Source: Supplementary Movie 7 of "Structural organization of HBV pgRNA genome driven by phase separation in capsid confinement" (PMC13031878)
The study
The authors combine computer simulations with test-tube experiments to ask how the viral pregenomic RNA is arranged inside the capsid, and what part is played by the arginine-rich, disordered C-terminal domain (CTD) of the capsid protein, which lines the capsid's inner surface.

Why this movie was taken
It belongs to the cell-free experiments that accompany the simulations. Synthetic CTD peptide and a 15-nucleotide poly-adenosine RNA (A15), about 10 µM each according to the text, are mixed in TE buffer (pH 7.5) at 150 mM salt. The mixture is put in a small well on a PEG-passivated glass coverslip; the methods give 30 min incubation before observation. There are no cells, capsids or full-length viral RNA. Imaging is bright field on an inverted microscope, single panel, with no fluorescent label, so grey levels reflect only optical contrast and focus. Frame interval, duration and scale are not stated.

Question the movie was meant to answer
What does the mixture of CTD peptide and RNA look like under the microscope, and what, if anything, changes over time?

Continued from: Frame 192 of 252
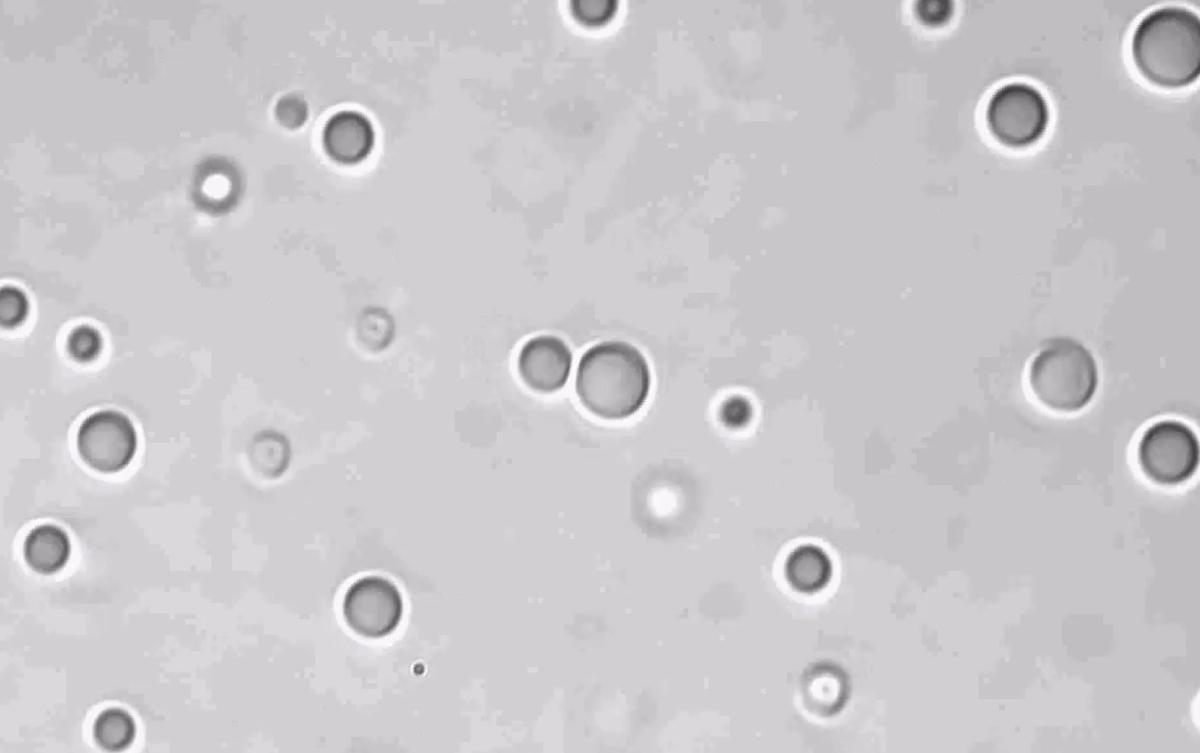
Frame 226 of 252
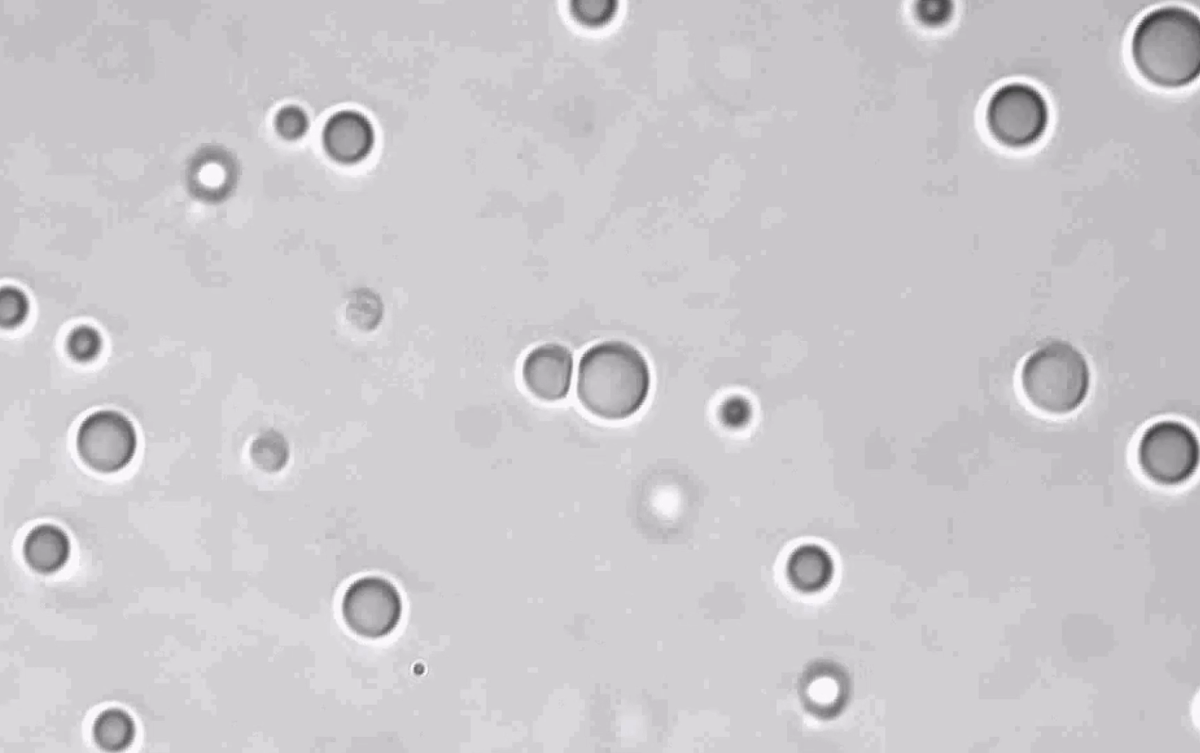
The trio's middle droplet presses against or overlaps the large stationary one, yet the two CTD-RNA bodies have not fused. The smaller droplet slides slightly down along its neighbour while their centres draw about a tenth closer than the sum of their radii. Both facing edges straighten as this happens, more obviously in the smaller droplet, and a thin bright band persists between them.

Either both bodies are flattening across a trapped buffer film, or they partly overlap at different heights, with each halo cutting across the other's edge. Thermal jostling is probably too weak to dent a droplet, and higher internal pressure should make the smaller one the stiffer and leave it rounder, which is not what is seen. The smaller droplet's edge also pales a little while its neighbour's does not, so the heights probably differ somewhat, and my earlier inference that similar focus meant comparable heights is less secure. Real contact with delayed fusion remains possible.

The small upper-left droplet regains its dark edge and draws slightly closer to its fixed neighbour, again without losing size. Suspended droplets move in differing directions, so shared flow explains less here. Coarsening and fluidity remain undemonstrated.

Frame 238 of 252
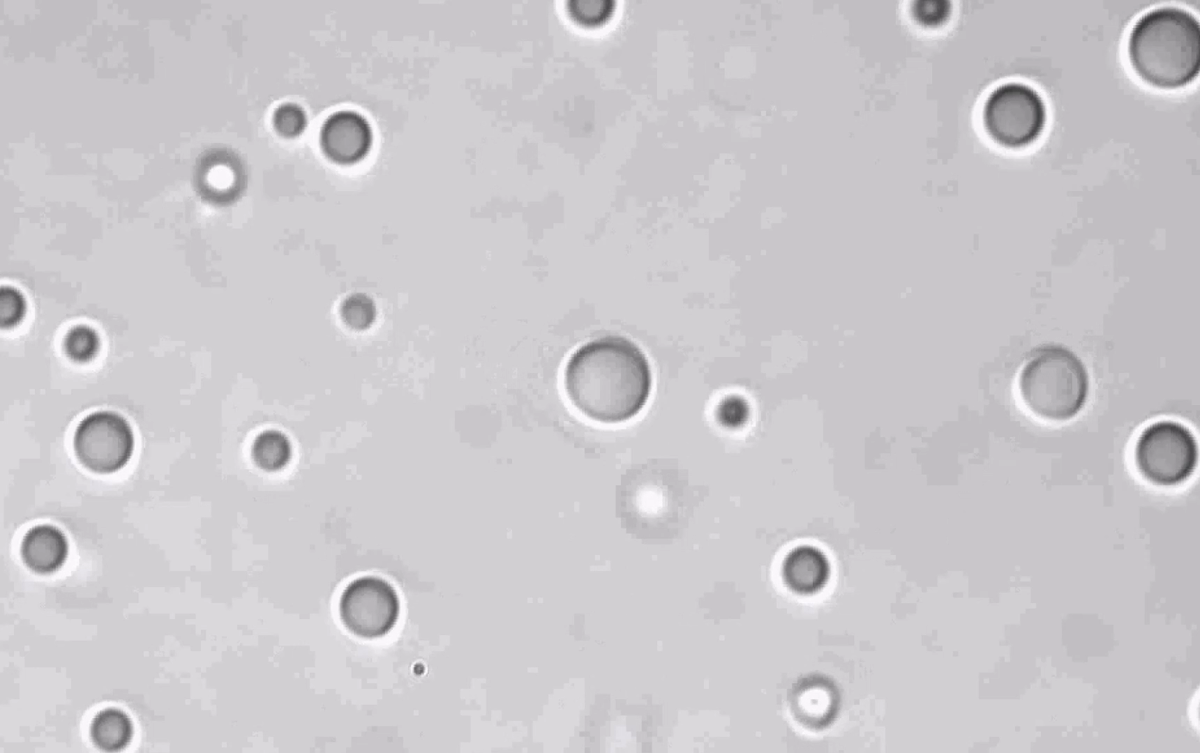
The CTD-RNA phase now passes its fusion test: the trio's middle droplet and its large neighbour coalesce, showing that the dense phase flows like a liquid. The two are still divided at frame 231; a broad neck joins them at 232, surface tension gives an egg shape by 235 and a near-circle by 238. Each picture is held for about three frames, so rounding takes only two new pictures and could be faster than it looks. The merged diameter matches the two volumes combined within a few per cent, so material is pooled with no obvious loss.

The slow step was therefore meeting and joining, not rearranging the interior. A draining film could have caused the wait, but the smaller droplet's edge paled just before the join, so it was also changing height and may have touched only then. The merged droplet settles almost where the large one sat, shifting about a tenth of the way expected for their shared centre of mass, which suggests that the glass anchored it.

Rapid rounding implies that peptide-RNA contacts break and re-form, though A15 and free CTD lack the length and tethering found in a capsid. Two small droplets to the left sharpen from faint to dark-edged, probably changing depth. The upper-left pair comes closest yet but stays separate.

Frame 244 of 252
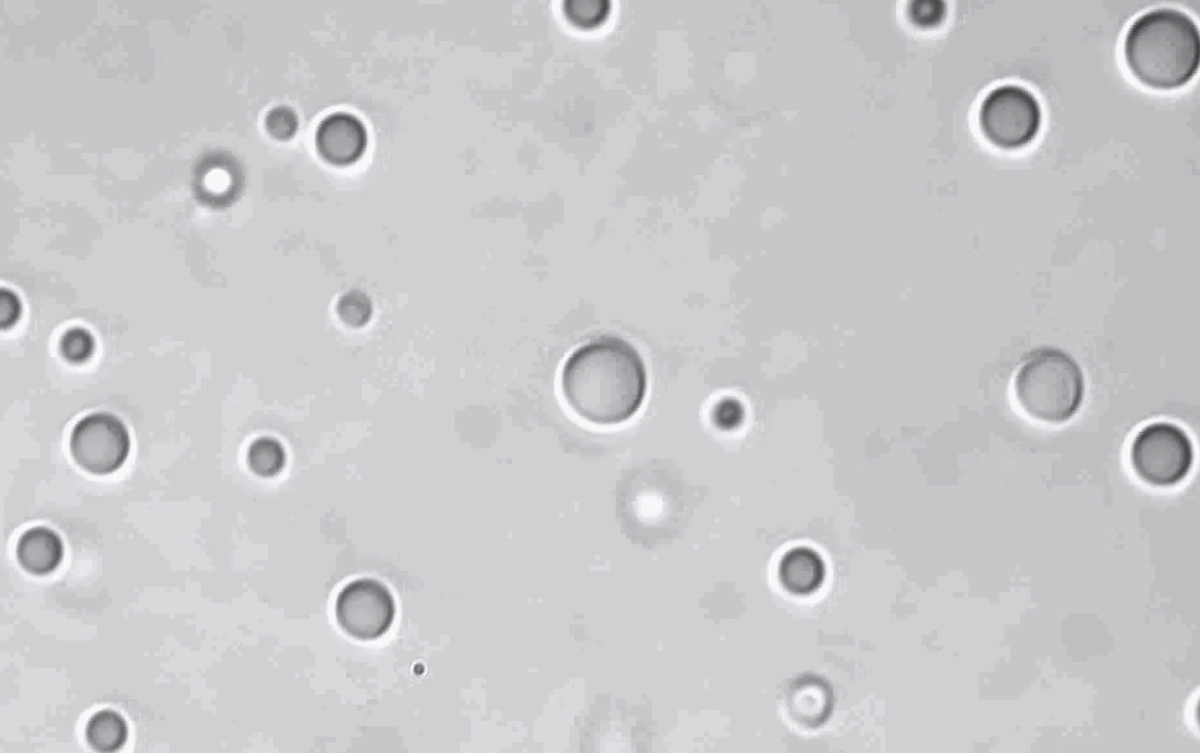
The fused CTD-RNA droplet has finished relaxing: it keeps its rounded outline and pooled size, with no re-splitting or measurable shrinkage. That is what surface tension predicts once two liquid bodies have minimised their shared surface. Its position among the fixed droplets is also unchanged, which supports anchoring on the glass.

Throughout the interval, all the fixed droplets shift together in small, growing steps, so the sample is moving in the view, and this is neither flow nor attraction. Relative to them, only the suspended droplets truly wander. The small upper-left droplet pales and ends slightly farther from its fixed neighbour, so coming close does not commit a pair to fusion. The droplet near the lower right loses its bright centre, again consistent with a change in depth.

Coarsening has so far been seen only through that one merger; the other droplets keep their sizes, so Ostwald ripening remains undetected. Fusion appears to be limited by how rarely droplets meet at the same height and by the delay before they join, since the fluid rounded up quickly once joined.

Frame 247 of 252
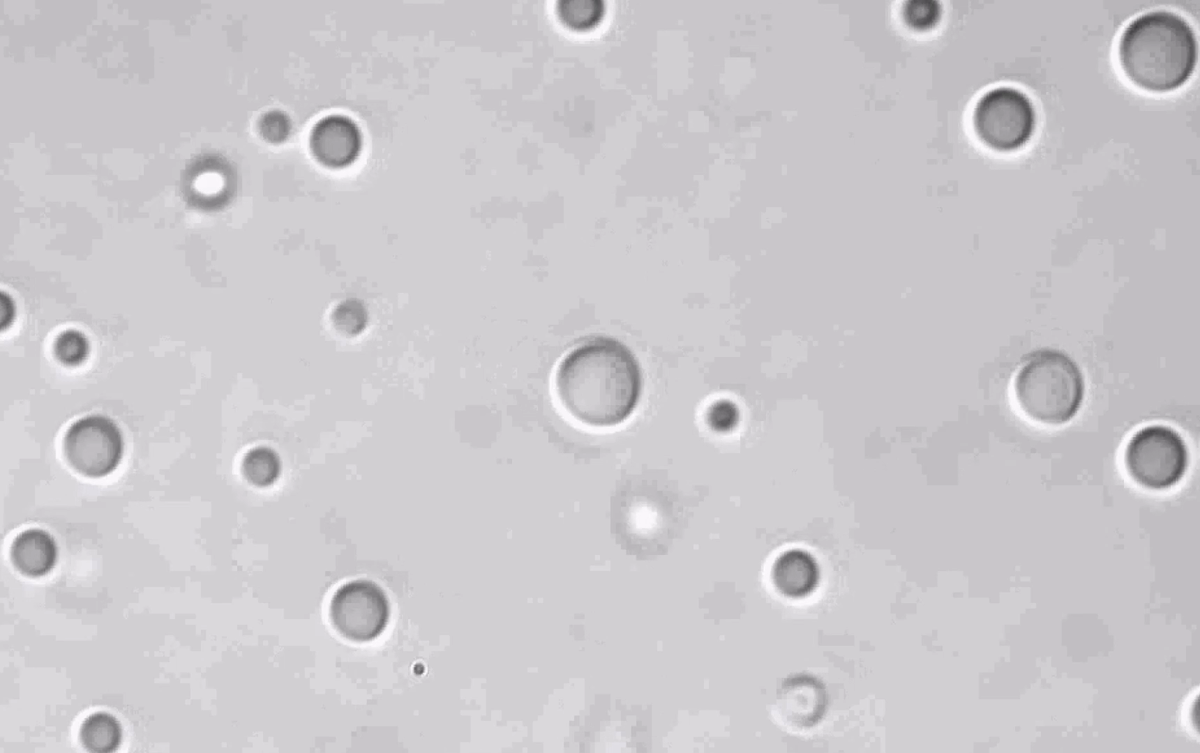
The merged CTD-RNA droplet stays round and keeps its pooled size, so nothing suggests further relaxation or loss of polymer. It moves with all the fixed droplets by the same small step, continuing the sample shift noted earlier, and so still behaves as if held on the glass.

Once that shared step is subtracted, only some suspended droplets really travel. The bright-centred one below the merged droplet and two small ones to its left move down together, whereas the large mover on the right goes rightward and the bright-centred upper-left one drifts slightly left. Weak flow that varies with place or height, added to diffusion, would explain this better than one uniform current or mutual attraction.

The lower-right droplet fades to an incomplete ring of similar width, probably by changing depth and not by dissolving. The upper-left pair keeps its gap, so no second fusion begins.

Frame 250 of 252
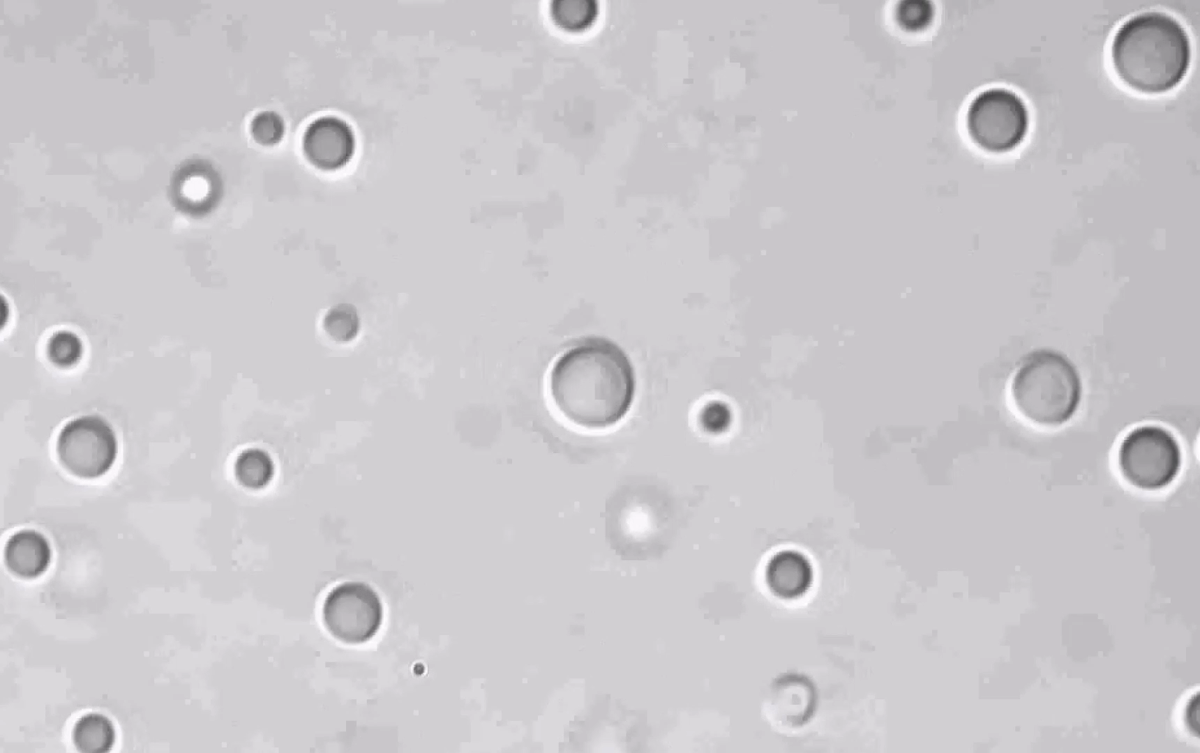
The CTD-RNA dense phase is now a quiet liquid. The merged droplet stays round at its pooled size and takes the same small step as the fixed droplets. A tiny dark speck, probably dirt on the optics, does not take that step, which confirms that the sample moved in the view.

With that step removed, the bright-centred droplet below the merged one and the lower of the two small droplets to its left barely move, while the upper small one continues down. The shared downward drift therefore did not last, which favours diffusion over steady flow, though this interval holds only one new picture and cannot exclude a weak current. The bright-centred upper-left droplet goes left and slightly down, and the large right-hand mover edges right.

The lower-right ring keeps its width, again no sign of dissolving, and the upper-left pair keeps its gap. Ripening remains undetected. The single fusion shows fluidity in these short-chain droplets, but cannot establish how mobile tethered CTDs and long RNA are inside a capsid.

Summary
Arginine-rich CTD peptide and A15 RNA are probably held together by many weak, exchanging contacts, mostly between charges, forming a dense phase that surface tension rounds into droplets. This phase is already present at frame 1, so its formation is not seen. Times are in frames because the interval is not stated; each picture is held for about three frames. Fixed droplets probably rest on the glass, while suspended ones wander sideways and in depth. Several fade and recover without narrowing (for example frames 65–147) while the fixed ones stay equally sharp, which indicates changing height and not dissolution. From about frame 44 to 186, the middle droplet of the central trio approaches its large, stationary neighbour, more directly than its own random steps would give by chance, so a local current or another bias probably helped. Their outlines then meet and overlap in projection without fusing until frame 231. A neck appears at 232, an egg shape at 235 and a near-circle at 238, at about the combined volume. Through frame 250 it stays round and intact, while the other droplets keep their sizes. From about frame 236 the whole sample shifts slightly. Meeting and joining, not internal flow, therefore seem to limit coarsening.

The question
The mixture forms smooth, round, separate droplets of many sizes that behave as a liquid. The main change is one fusion: two bodies until 231, joined at 232, a near-circle at 238, stable through 250. Otherwise droplets mostly move and change depth, with no measurable growth, shrinkage or dissolution.

The movie answers the descriptive question clearly, although fluidity rests on a single event. It does not show how droplets form, whether both partners are needed or present inside, or how viscous they are, since time and length scales are missing. How tethered CTDs and long RNA behave inside a capsid also remains open. In the paper's simulation of A15 on a sheet of CTDs (Supplementary Movie 9), clusters also merge, but at least one product is still elongated at the end.

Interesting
First, the fusing pair stays together in projection for about 45 frames, then rounds up within about six, and the upper-left pair comes close (nearest near frame 235) and separates again. A draining buffer film could delay fusion, but the smaller droplet's edge pales just before joining, so a height difference is at least as likely. Repulsion from excess surface charge is a weaker guess: the CTD has 16 arginines (PMC7412469) and A15 about as many phosphates, so an equimolar mix should be nearly balanced if the peptide is the whole, unphosphorylated CTD. Bringing droplets together with optical tweezers while varying salt and peptide:RNA ratio, with single-droplet electrophoresis as used for other condensates (PMC11053090), would test this.

Second, the merged droplet settles almost where the large one sat, moving only about a tenth of the way to their shared centre of mass. This suggests pinning despite the PEG coating, with moderate confidence from one event. Confocal side views and other coatings would reveal contact area and adhesion.

Third, large and small droplets coexist with no detectable ripening. The movie may simply be too short, but ATP–polylysine coacervates also showed none over an hour, which its authors attribute to electrostatic attraction and translational entropy in the dense phase (PMC8217494). Long, calibrated recordings and photobleaching of labelled peptide and RNA would separate these explanations.

